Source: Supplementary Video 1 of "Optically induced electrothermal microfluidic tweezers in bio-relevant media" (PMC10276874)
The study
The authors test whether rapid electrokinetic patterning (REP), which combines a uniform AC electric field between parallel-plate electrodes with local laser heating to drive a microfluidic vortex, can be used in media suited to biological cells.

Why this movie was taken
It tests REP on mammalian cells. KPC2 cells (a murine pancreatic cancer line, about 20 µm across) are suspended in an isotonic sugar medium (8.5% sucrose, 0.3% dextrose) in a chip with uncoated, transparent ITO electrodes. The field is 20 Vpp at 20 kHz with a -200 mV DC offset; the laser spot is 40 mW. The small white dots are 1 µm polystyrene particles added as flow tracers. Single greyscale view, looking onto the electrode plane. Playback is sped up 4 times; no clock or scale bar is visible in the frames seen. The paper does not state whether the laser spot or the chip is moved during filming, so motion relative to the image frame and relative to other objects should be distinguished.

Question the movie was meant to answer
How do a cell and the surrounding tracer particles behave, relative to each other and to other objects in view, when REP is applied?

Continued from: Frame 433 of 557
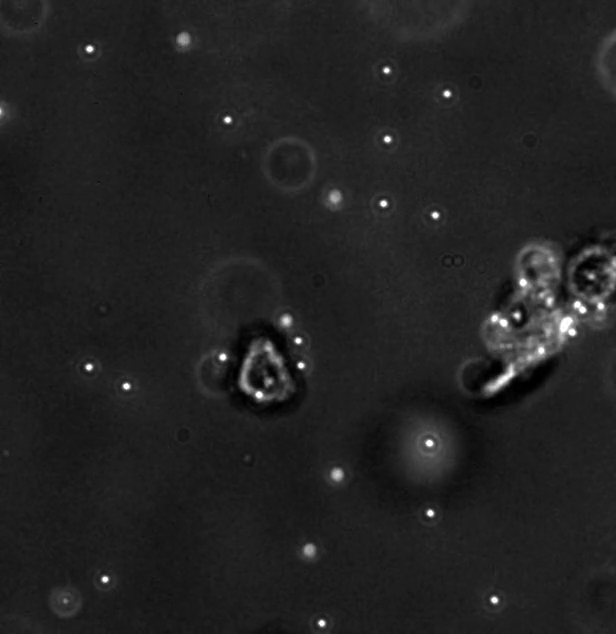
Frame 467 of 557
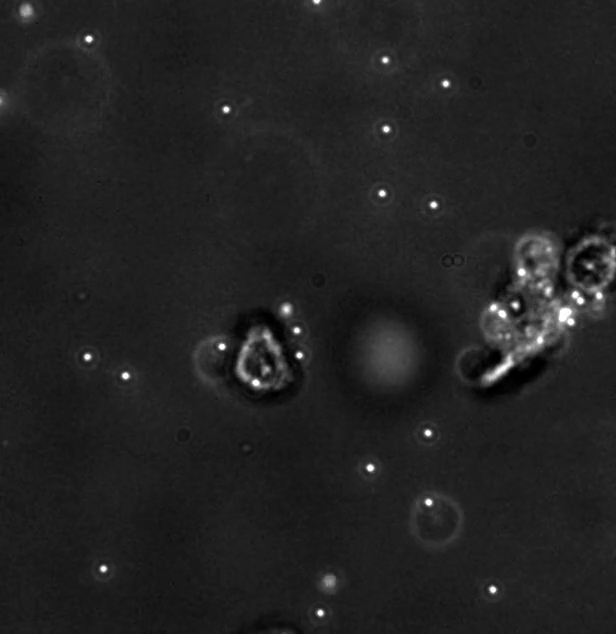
The vortex is carrying the blurred cell toward its inflow centre, while the loose angular body has almost stopped responding. The chip is still until a short late step, so the cell's motion is flow-driven: it hovers over a stuck tracer, then sets off and covers about 1.4 body lengths toward the region above and right of the body. It stays out of focus and leaves the tracer undisturbed, so it is probably suspended above the electrode.

That region looks like the upflow: a tracer from the upper left runs in near focus, then swells into a ring above the body. Outside it, rings move outward, one below refocusing as it goes. Two lower near-focus tracers drift sideways or outward, so the inflow is uneven.

The body creeps only about 5% of its length, away from the stuck pair. Frame 433's argument that the step was too quick therefore looks incomplete: with ample time it still does not recover, so adhesion, obstruction by the pair or a local force balance probably holds it. The granular clump stays anchored.

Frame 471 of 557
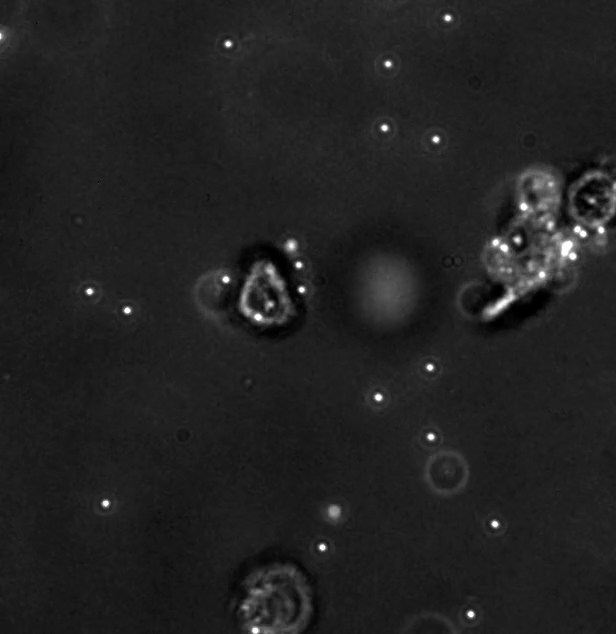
The vortex keeps running through another chip step, but neither the loose angular body nor the blurred cell shows REP holding. The chip moves just over one body length, slowing to a stop by the end. The body goes with the stuck bead pair to within about 2% of its length, so its grip on the substrate persists. The blurred cell also covers about 98% of the step despite probably being suspended. The medium filling the chip is therefore probably carried along with the electrodes, and co-movement over so short a step cannot prove adhesion or rule out a weak trap.

Small tracers reveal the flow: the two lower near-focus ones gain 8-12% of a body length obliquely inward, so the sideways or outward drift noted at frame 467 was temporary. The lower ring travels outward by about a third of a body length while shrinking by a fifth, fitting the return limb.

The granular clump and the bead-laden cell re-entering below remain stuck.

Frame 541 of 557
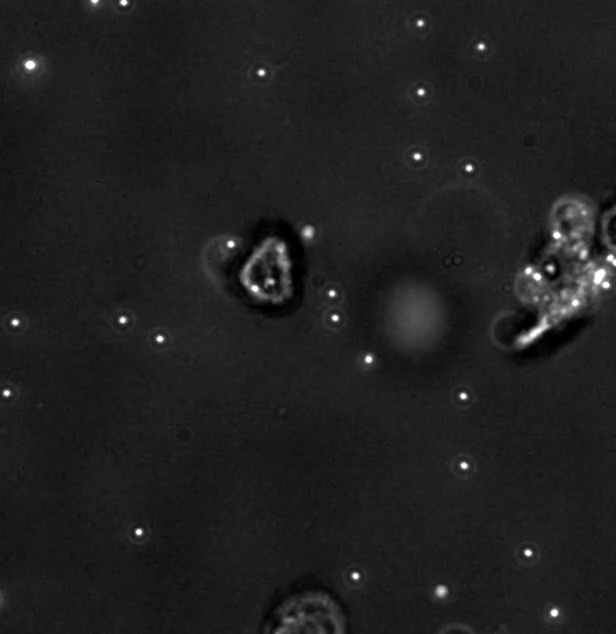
The loose angular body breaks away from its stalled position and responds to the flow again, as if the contact inferred at frames 467 and 471 has given way. It first rides with the chip, then begins to slip abruptly and continues, ending about 0.9 body lengths across the substrate and clear of the still-stuck bead pair. A near-focus tracer below surges in nearly the same direction at the same moment, so a shared flow change or a small jerk of the chip may have helped. The body changes little sideways in view while the chip advances, as a stationary soft trap would allow. When a brief chip back-step carries it to its earlier preferred place, its slip stops and slightly reverses, then resumes once the chip carries it off again, which supports a balance point there.

One tracer shows almost a whole vortex turn: it comes in beside the granular clump, swells out of focus above and right of the body, then reverses outward, probably lifted into the return limb. The lower-right ring travels outward, sharpens and slows, fitting descent.

The blurred cell now follows the substrate, gaining less than a tenth of a body length despite the inflow around it, so it may have stuck, perhaps to the opposite electrode. The granular cells stay stuck.

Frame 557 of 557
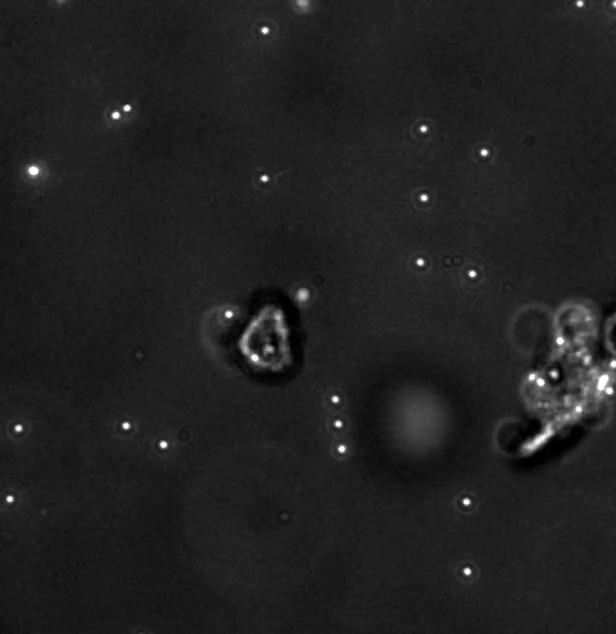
The vortex is again acting on the loose angular body, while the electrode surface, rather than the trap, seems to catch a tracer. With the chip almost still, the body drifts back slowly toward its preferred place. When the chip then accelerates, the body is carried most of the way but slips faster, about 0.6 body lengths overall. A restoring pull that grows with displacement would explain this; incomplete coupling to the medium is less likely, because the body followed larger, quicker jumps at frames 373 and 433 to within about 2%. Its companion beads slip by similar amounts.

The near-focus tracer runs half a body length inward, then slows beside the stuck pair, sharpens and follows the substrate through the jump, so it has probably adhered. The ring beside the clump travels outward and shrinks by half, fitting the return limb.

The blurred cell again keeps pace with the substrate, as it has since about frame 467, so it has probably adhered at its own depth. The granular clump stays anchored. Overall, the movie supports a soft hydrodynamic hold of limited reach on one loose body of uncertain identity while tracers circulate past; adhesion beats it for attached cells, and fast chip motion overrides it.

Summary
A laser-warmed spot in an AC field should drive a vortex that draws fluid in along the electrode and lifts it at the centre. The laser and field are not visible here, and timing is by frame because there is no clock. Early on (frames 1-25), the granular KPC2 cells prove stuck to the electrode and so mark chip motion. By frame 63 tracers circulate: near-focus ones run inward, blur as they probably rise, and travel outward at another depth. From frames 25-339 one loose angular body, probably a shrunken cell, repeatedly returns toward a preferred place, clearly from both sides by frame 339. Fast chip steps still carry it off. Left about three and a half granular-cell widths away at frame 339, it drifts slowly farther out until frame 371, and returns only after the chip jumps back. It stalls beside a stuck bead pair around frames 433-495 and breaks free by frame 541. Over the whole movie the anchored clump crosses the view by about seven granular-cell widths, while the body shifts by just over one, having slipped about six widths across the substrate.

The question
Partly answered. The loose body is weakly retained near one place in view while anchored cells and stuck tracers move past it; free tracers circulate through the region, and a few beads travel with the body or stick to the electrode. Away from its stalls, the body's slip points back to that place from either side and quickens with displacement, to about 5% of a cell width per frame at one to one and a half widths. Most near-focus tracers within two to three widths converge on the same place, to within about half a width. The hold therefore has a limited reach, and beyond it at frame 371 the body slips outward. Frames 181, 197, 269 and especially 339 show restoring motion; frames 63, 165, 429 and 541 show circulation best. Frames 65, 199, 373 and 433 show the chip and medium carrying the body with little slip. Inflow with soft hydrodynamic holding fits best, and other work attributes REP's sideways force to drag from the ring vortex, with electrode-particle attraction competing against recirculation [PMC9786868]; electrode attraction cannot be separated here. The body's identity, the laser's position and the absence of a field-off comparison limit the conclusion.

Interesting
First, the blurred cell responds to the vortex and then stops. Up to about frame 463 it slips some eight cell widths inward over the substrate, in surges and stalls, so "uncaptured" in the notes understates the pull on it. From frame 467 to the end it follows the chip almost exactly, although tracers nearby still move. It may have adhered, perhaps to the opposite electrode, or lie at a depth with little flow. Confidence is moderate that the behaviour changed and low for the cause; focal stacks and switching the laser off would test it.

Second, a faint round outline accompanies the angular body, and similar ones sit beside granular cells and the clump. These may be membrane blebs, suggesting stress from detachment, sugar medium, heat or field; in other optically driven electrokinetic work, hours in plain sucrose solution lowered cell viability [PMC8645848]. Some predate any visible trapping. Confidence is low to moderate; viability and membrane dyes, with field-only and laser-only controls, would help.

Third, granular cells stay stuck while the angular body slides, so surface adhesion may decide which cells REP can move. Adhesion is clear, but its cause is not: nonspecific sticking and integrin binding are both possible. Passivated electrodes, divalent-ion changes and measured detachment flow would distinguish them.

